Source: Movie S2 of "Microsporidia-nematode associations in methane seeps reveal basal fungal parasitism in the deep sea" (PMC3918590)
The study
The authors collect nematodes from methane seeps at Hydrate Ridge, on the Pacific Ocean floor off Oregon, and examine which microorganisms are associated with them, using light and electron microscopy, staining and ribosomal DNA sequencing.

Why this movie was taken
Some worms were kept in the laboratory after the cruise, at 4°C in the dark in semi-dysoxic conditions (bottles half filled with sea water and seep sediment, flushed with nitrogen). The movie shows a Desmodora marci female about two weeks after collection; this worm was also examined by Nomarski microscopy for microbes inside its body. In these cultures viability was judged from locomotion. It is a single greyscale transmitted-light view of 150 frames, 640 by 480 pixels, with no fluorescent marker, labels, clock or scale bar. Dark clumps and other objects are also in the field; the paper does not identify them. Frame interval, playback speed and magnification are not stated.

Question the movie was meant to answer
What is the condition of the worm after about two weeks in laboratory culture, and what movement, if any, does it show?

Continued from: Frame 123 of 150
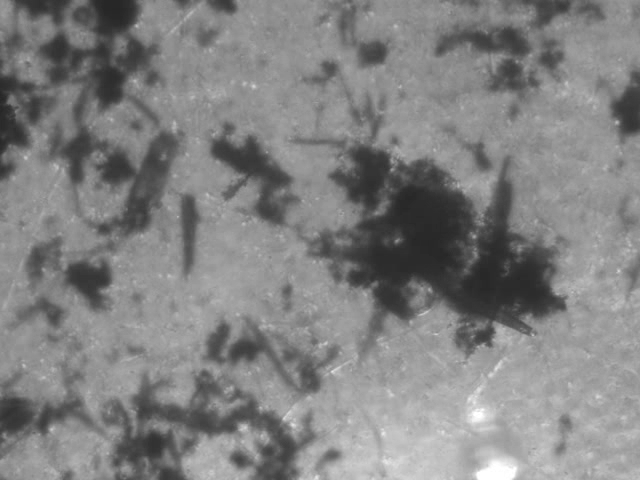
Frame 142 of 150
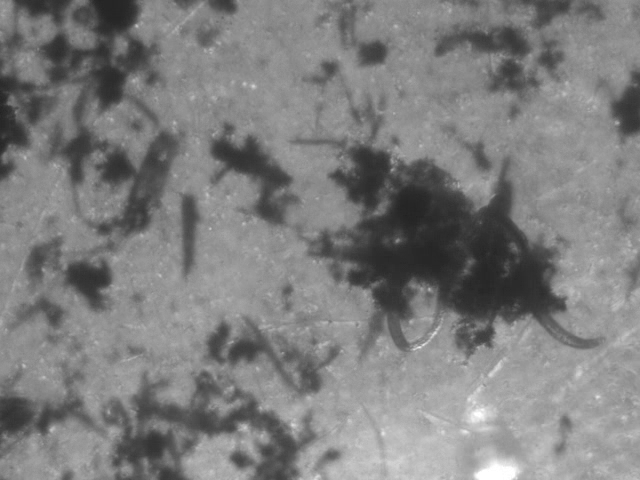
The worm is opening its hidden coil into a series of alternating bends spread across the two debris lobes. The free end extends quickly until about frame 129. Then its base slides outward along the neighbouring lobe and its tip curls away and upward, so sideways sweeping takes over from lengthening. Meanwhile a rounded fold rises in the gap between the lobes and shifts outward, with a limb bowing down toward the free end, and the U-shaped loop beneath the main clump grows steadily.

These bends are probably parts of one body, with dorsal and ventral muscle shortening in turn along it and the debris providing resistance, though tilt could expose some of the length. The loop has grown from the curved edge first seen at frame 122, where bright lines showed at frame 104, supporting hidden body there all along. The worm therefore still spans the clump and has not crossed it. The lobes and the upright spike barely move, so muscle, not drift, drives this vigorous activity.

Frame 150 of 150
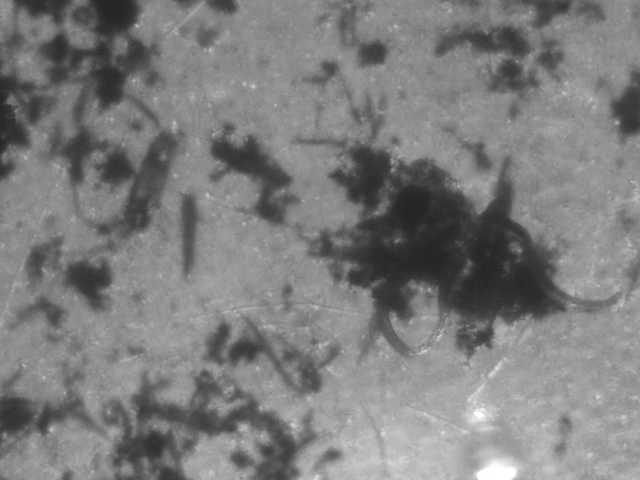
The worm is sweeping its free end steadily outward and up while the body behind it slides across the neighbouring debris lobe. The limb first emerges below the lobe's ragged corner, lies across it midway, then runs outside it by frame 150, while the lobe barely yields. Its course can now be followed almost continuously from the rounded fold to the upturned tip, which strengthens my reading that these are one body.

The fold and free end curve in opposite directions, fitting dorsal and ventral muscle acting on successive segments, with internal pressure keeping the bends smooth. The loop beneath the main clump widens slightly, so activity or transmitted tension probably extends there too.

After about two weeks in culture, this female is alive, and her vigorous, smooth bending shows working neuromuscular control. She never travels clear of the debris; whether she is tethered, sheltering or searching remains unresolved, and movement alone cannot show that she is fully healthy.

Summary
A nematode moves by shortening longitudinal muscle on one side of a pressurised body wrapped in elastic cuticle, so the body bends instead of collapsing. This female lies coiled in debris and bends throughout, with times known only as frame numbers. From frames 1 to 50 her free end swings off the aggregate's margin and then lengthens past her coil, probably as turns slide and unwind. From 50 to 96 the coils tilt, merge and reopen in three dimensions, ending as a ring with a hairpin beside it. From about 92 the aggregate's farther lobe is levered aside, by about three body widths at frame 100, and it springs back by about 113 to 120. From 96 to 106 the hairpin unfolds, the limb shoves a neighbouring debris strand and sweeps back to the aggregate's margin, and the coil pulls outward. By 120 limb and coil are under cover. A narrow end emerges on the far side by 123 while a loop begins to show beneath the main clump, and by 150 a fold, a free end and that loop span both lobes, probably one body. She repositions repeatedly but never leaves the debris.

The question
The movie answers clearly that this worm is alive after about two weeks, and that she moves vigorously. Bends reverse in frames 1 to 20, the hairpin opens in 96 to 103, the limb sweeps in 103 to 109, and new bends spread across the lobes in 123 to 150. Distant clumps stay still, and her bends do not follow the steady glide of a fine bright thread across the field, so currents are not responsible. The strand displaced at 99 to 102 and the lobe displaced at 92 to 100 show real force. Her condition is answered only partly: neuromuscular control works, but feeding, reproduction, internal microbes and overall health are not visible. The authors' legend reports that Nomarski microscopy found this female infected by microsporidia; nothing in these frames shows the infection, so the movie adds only that it had not abolished vigorous movement. Sustained travel is not seen, and speed cannot be measured without a frame interval. One worm also cannot give culture survival.

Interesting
First, some of the worm stays at the aggregate throughout, even when the coil pulls outward (96 to 106). She could be held by tail-gland adhesive (caudal glands are known in *Desmodora*, PMC8475547), entangled or seeking contact. I am confident of the association, not its cause. Test by offering clean grains, clearing debris and staining for secretion.

Second, tight stacked coils open into long reaches (20 to 50, 96 to 103), and the coils tilt and twist. Coiling may store body length for searching, or be a response to cold, low oxygen or light. Confidence is moderate for unspooling, low for purpose. Test with two-angle or focus-stack imaging under controlled oxygen, temperature and light.

Third, the debris recoils: the farther lobe swings out as the coil emerges and returns almost to its starting place once the worm withdraws. Confidence is high for the movement and moderate that hidden body segments pried it, since the contact is out of sight. The aggregate may be bound by mucus or microbial film that stretches. A scrap shed from the tip at 104 is weaker evidence for stickiness, because it drifts on to a neighbouring clump after the worm has gone under cover. Test with lectin staining of the aggregate, and with tracer beads or a calibrated fibre to separate water motion, adhesion and worm force.

